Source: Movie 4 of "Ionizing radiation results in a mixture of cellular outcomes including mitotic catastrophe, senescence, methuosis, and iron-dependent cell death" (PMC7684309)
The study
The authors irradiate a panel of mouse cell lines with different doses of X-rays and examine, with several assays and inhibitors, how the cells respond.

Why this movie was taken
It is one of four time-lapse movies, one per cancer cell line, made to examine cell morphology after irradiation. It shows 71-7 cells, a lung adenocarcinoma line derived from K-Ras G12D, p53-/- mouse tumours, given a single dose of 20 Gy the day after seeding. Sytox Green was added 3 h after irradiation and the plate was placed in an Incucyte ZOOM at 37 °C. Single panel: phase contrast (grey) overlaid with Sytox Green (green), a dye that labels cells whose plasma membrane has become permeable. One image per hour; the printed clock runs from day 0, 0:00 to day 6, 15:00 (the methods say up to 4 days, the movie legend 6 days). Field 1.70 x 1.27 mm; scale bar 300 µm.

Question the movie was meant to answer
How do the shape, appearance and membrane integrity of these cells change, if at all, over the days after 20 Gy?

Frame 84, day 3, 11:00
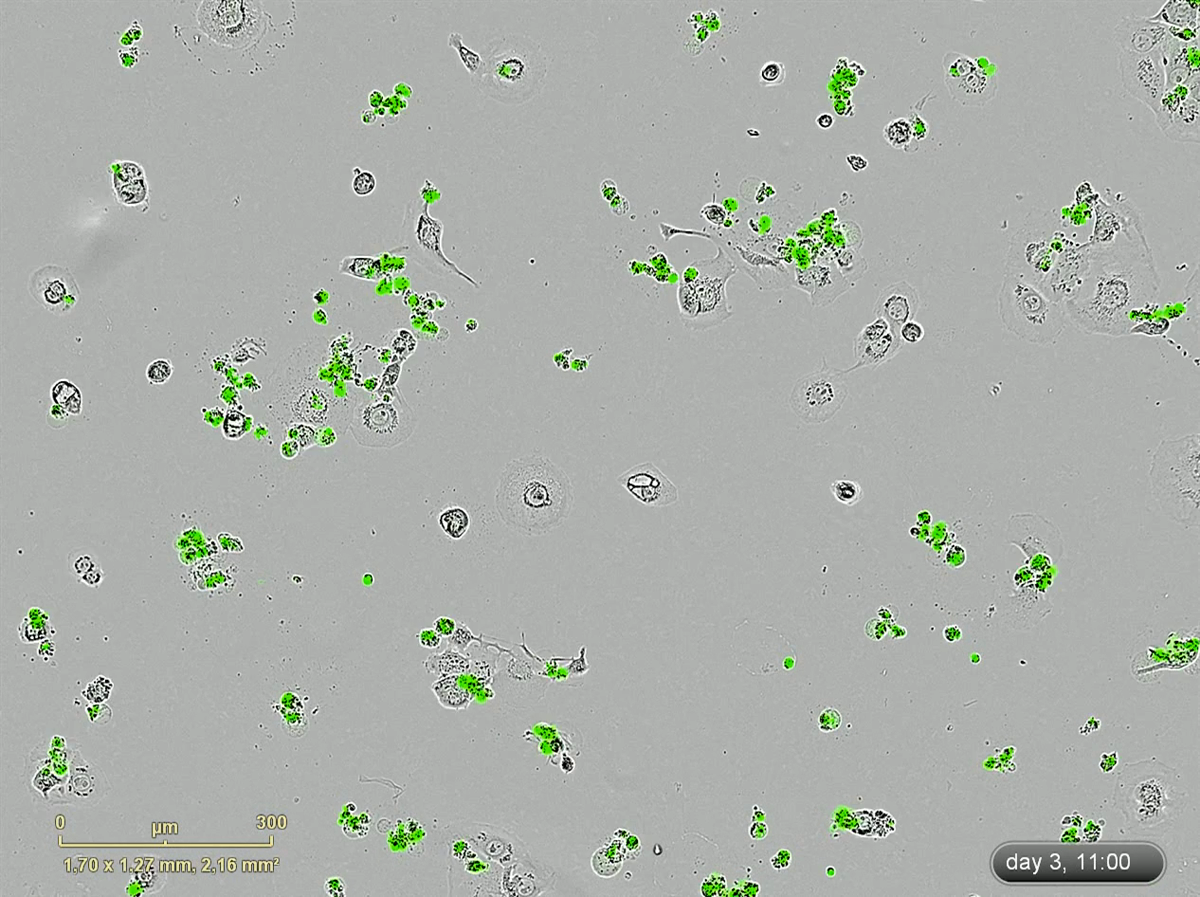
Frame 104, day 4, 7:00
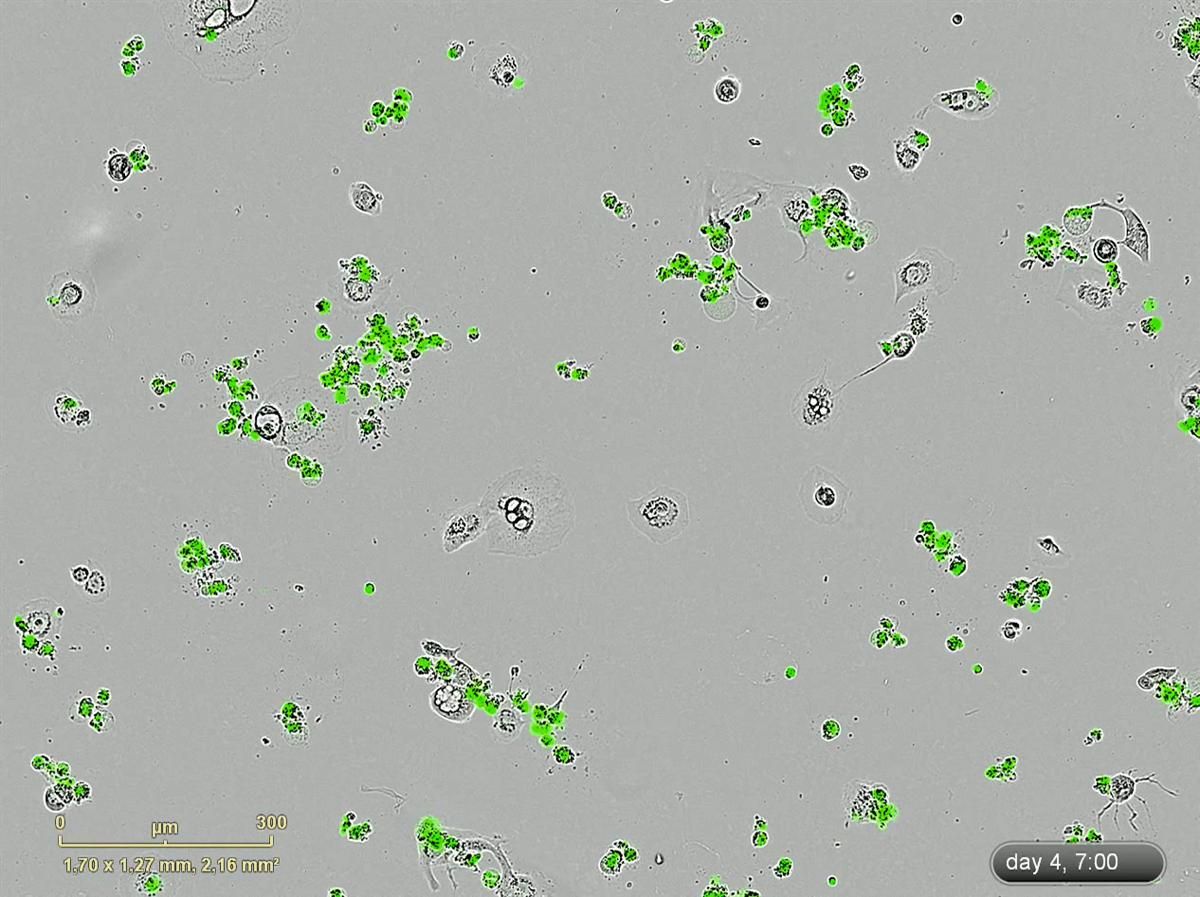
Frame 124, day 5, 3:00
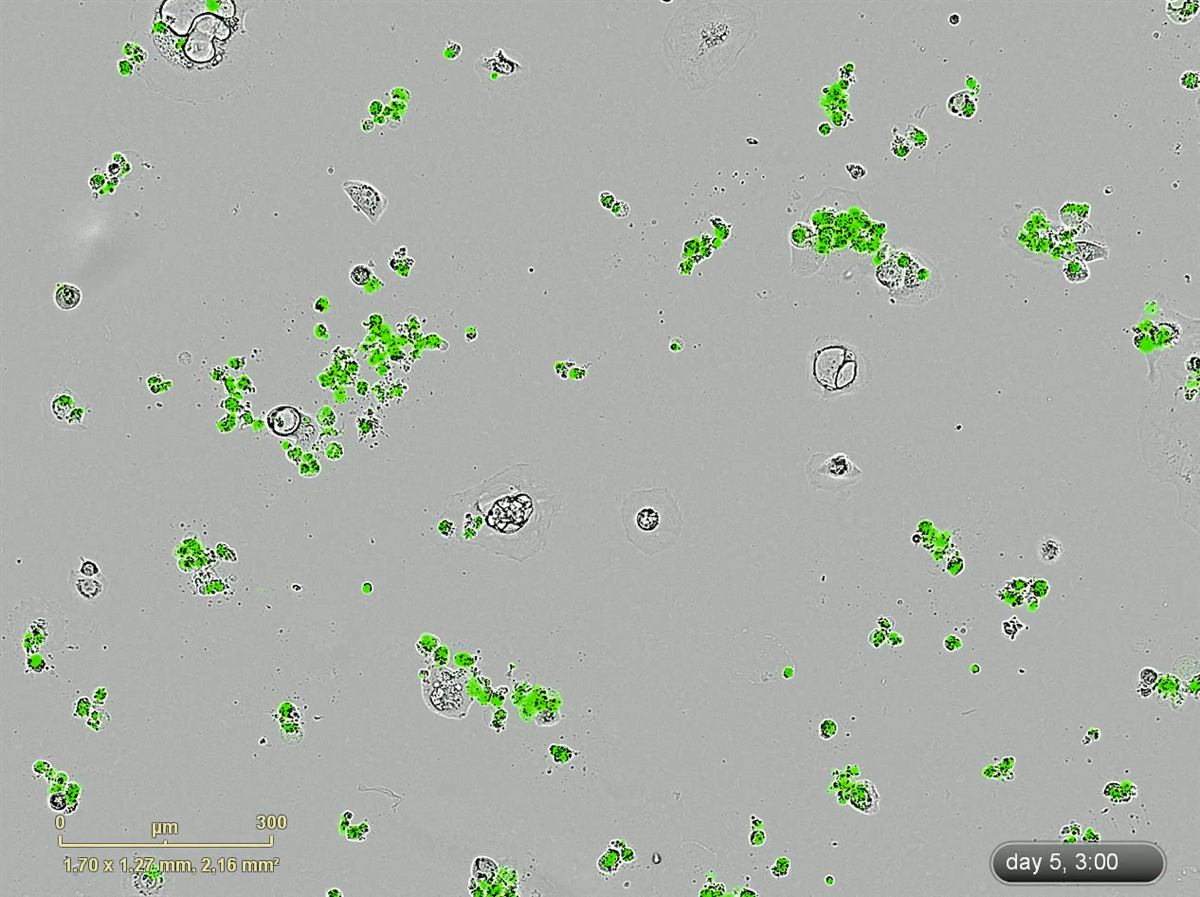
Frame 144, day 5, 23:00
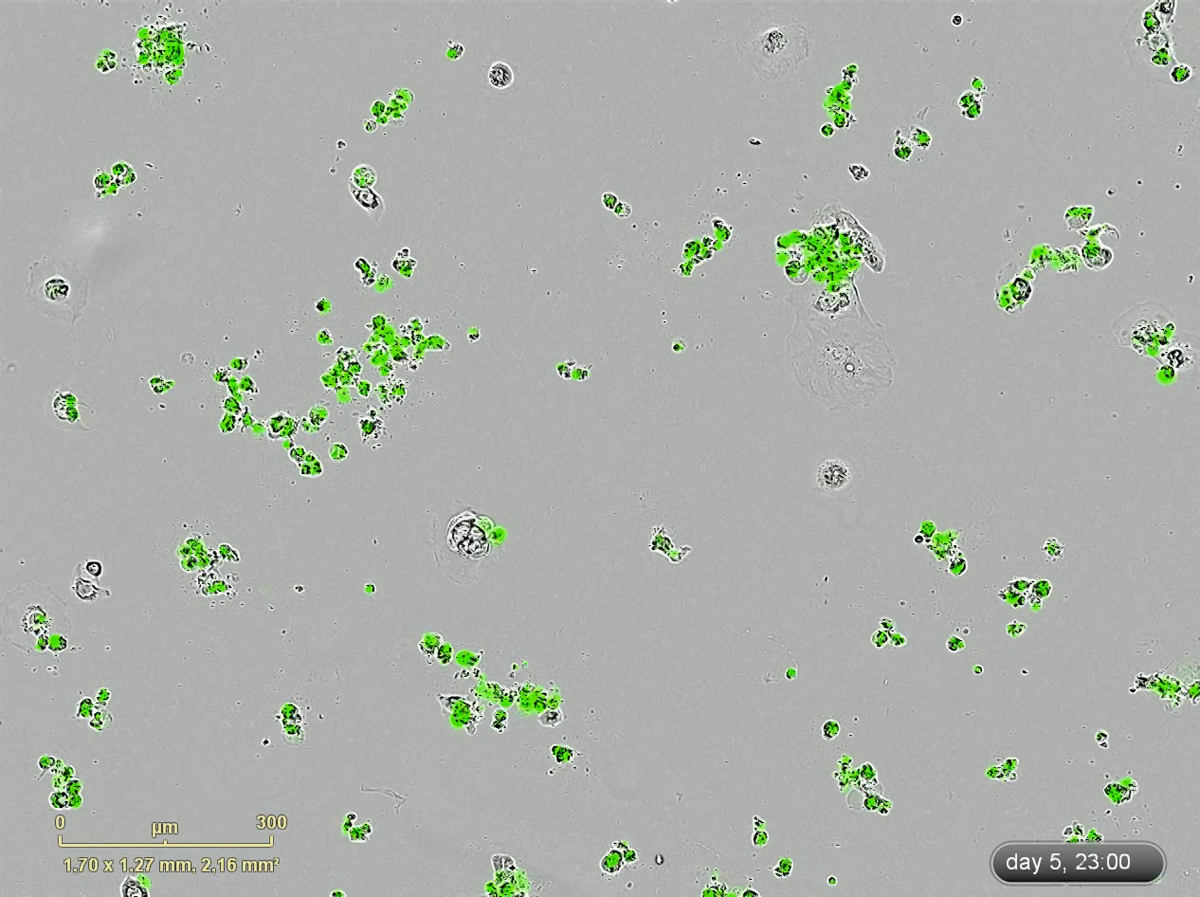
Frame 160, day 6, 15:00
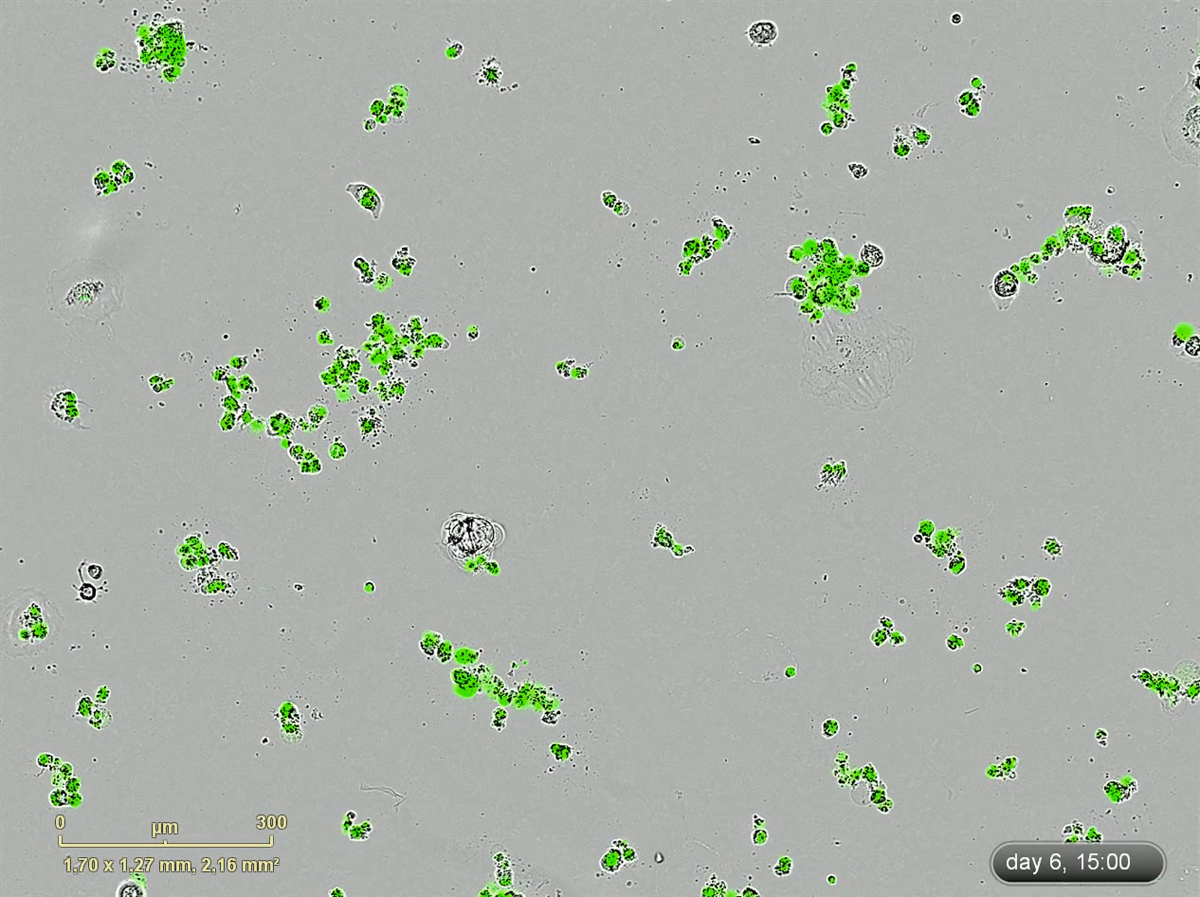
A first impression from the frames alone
Vacuolated cells across the field lose their vacuoles within the same few hours on day 5. Between day 5, 3:00 and 11:00 the cell between the right islands empties and survives. The upper-left giant fragments. The rounded, large-vacuole cell at the lower edge of the left island collapses to a granular body between 7:00 and 11:00. The many-vacuoled cell in the lower cluster is replaced by a small body and Sytox-positive material by 7:00. These cells do not touch, and after more than four asynchronous days the coincidence is striking. A shared trigger such as an osmotic, pH, temperature or handling disturbance, or a medium threshold, is possible. The central vacuolated cell keeps its vacuoles, so the effect is not universal and chance remains possible with so few cells.

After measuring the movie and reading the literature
Vacuolated cells' near-simultaneous collapse looks like chance
Of four fluid-swollen irradiated cells said to lose their bubbles together, only two did so within the same hour; the other two began hours earlier or later, and clustering this tight is expected by chance.

The tests that would decide this (other fields and wells, handling logs, an osmotic or temperature step) cannot be run from the published files. What follows is one field.

Days after 20 Gy, a minority of surviving 71-7 cells fill with phase-lucent vacuoles, which the authors call methuosis. The first reader saw four distant vacuolated cells lose them between day 5, 3:00 and 11:00 and suspected a shared trigger.

All four losses are real, but only two of four share an hour. The gap cell and the upper-left giant both empty between frames 126 and 127. The lower-cluster cell lost most of its lumen at frame 119, before the window. The left-island cell is unchanged at frame 129 and declines over 130-132. Three of the four die; the gap cell flattens and stays Sytox-negative for 33 h. The giant had already crumpled and refilled at 119-122. The central cell enlarges throughout. Other vacuolated cells regress or die from frame 91 on.

Across 13 losses timed by eye, the densest 9-h window holds four or five, as dense or denser in 99% or 70% of uniform draws. A same-hour pair occurs in 82%. Narrower event sets are less comfortable (P 0.09-0.35), but chance is enough.

One measurement goes the other way. Stage jitter is shared hour by hour with the CT26 and MCA205 movies, so they were scanned together. Sideways jumps occur in only four frames, two of them 119 and 126, and 4 of 13 losses fall within the hours they open (P 0.02, or 3 of 13 and P about 0.09 with the other scoring). This was found after the fact. Against it, Sytox onsets do not bunch after the jumps in any of the three movies, and one giant-vacuole CT26 cell passes both unchanged. CT26 and MCA205 hold few vacuolated cells, so they are weak controls. A disturbance limited to this well is not excluded.

Fig. S6d shows two cells that match this movie's gap and central cells; the passages read say nothing about when vacuoles vanish. Reversible giant vacuoles are known in detached epithelial cells, where they break up gradually, and intracellular rupture in acinar cells, where it kills.

Seen: the times, areas and fates. Inferred: that the events are independent. Untested: cause and mechanism, including whether the gap cell expelled or internally ruptured its vacuoles. The timing is ordinary; that one cell's survival is more worth following.

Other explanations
(1) Plate-level mechanical, thermal or handling disturbance, about 13%. FOR: single-frame sideways displacements of 8-14 px shared by three movies occur only at f8, 47, 119 and 126; the cluster cell lost lumen and the giant crumpled at f119, a rounded cell fragmented at f120, two cells emptied at f127; 4 of 13 losses in those hours (P 0.02), and 6-7 of 13 against 3.1 expected if vertical excursions are included. AGAINST: chosen after the fact; similar vertical jitter occurs all through and may be stage indexing only; Sytox onsets do not follow it in 3 of 3 movies; a giant-vacuole CT26 cell passes both moments unchanged (1 cell); 2 vacuolated cells in this field do not respond. (2) Medium threshold (osmolarity, pH, nutrients), about 4%: should be general, yet the central cell gains lumen. (3) Signal from a rupturing neighbour, about 1%: cannot be ordered at one image per hour. (4) Focus, splice or display artefact, about 2%: changes are local to cells.

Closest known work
PMC7684309 (source, opened): same vacuolated cells; no loss timing or recovery in passages read. PMC11542918 (opened, passages): giant unilocular vacuoles in detached MCF-10A cells are reversible, breaking up gradually as cells re-adhere and spread; nearest to the gap cell, but different trigger and gradual rather than within one hour. PMC6023832 (opened, passages): giant endocytic vacuoles in pancreatic acinar cells rupture inside the cell or fuse with the plasma membrane; 30 ruptures in 220 cells, death 27 min later; a precedent for abrupt loss, but the gap cell survived. PMC4329815 (methuosis review, opened at one passage): vacuolated cells lose ATP and rupture, like the dying cells here. PMC9203271 and PMC11599563: abstracts only. What is left as new is one cell's abrupt emptying and survival after irradiation; synchronous collapse was not found in four searches, but is not supported here either.

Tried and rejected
Global focus, background or texture step at f127: none unusual. Total Sytox area rises 853 px at f127, the largest step in f102-151, but close to 813 at f106 and affected by stage shift; onset counting, which registers the frames, shows no excess after f119 or f126. Automated lumen-loss tracking printed nothing at first; rerun it found losses at f120, 127, 132 and 144, covering 3 of the 4 named cells and missing the upper-left giant, with 0-4 sites at risk per frame, so it has little power. Its CT26 losses (f115, 137, 143, 147) and MCA205 losses (f101, 102, 123) do not coincide with the window.

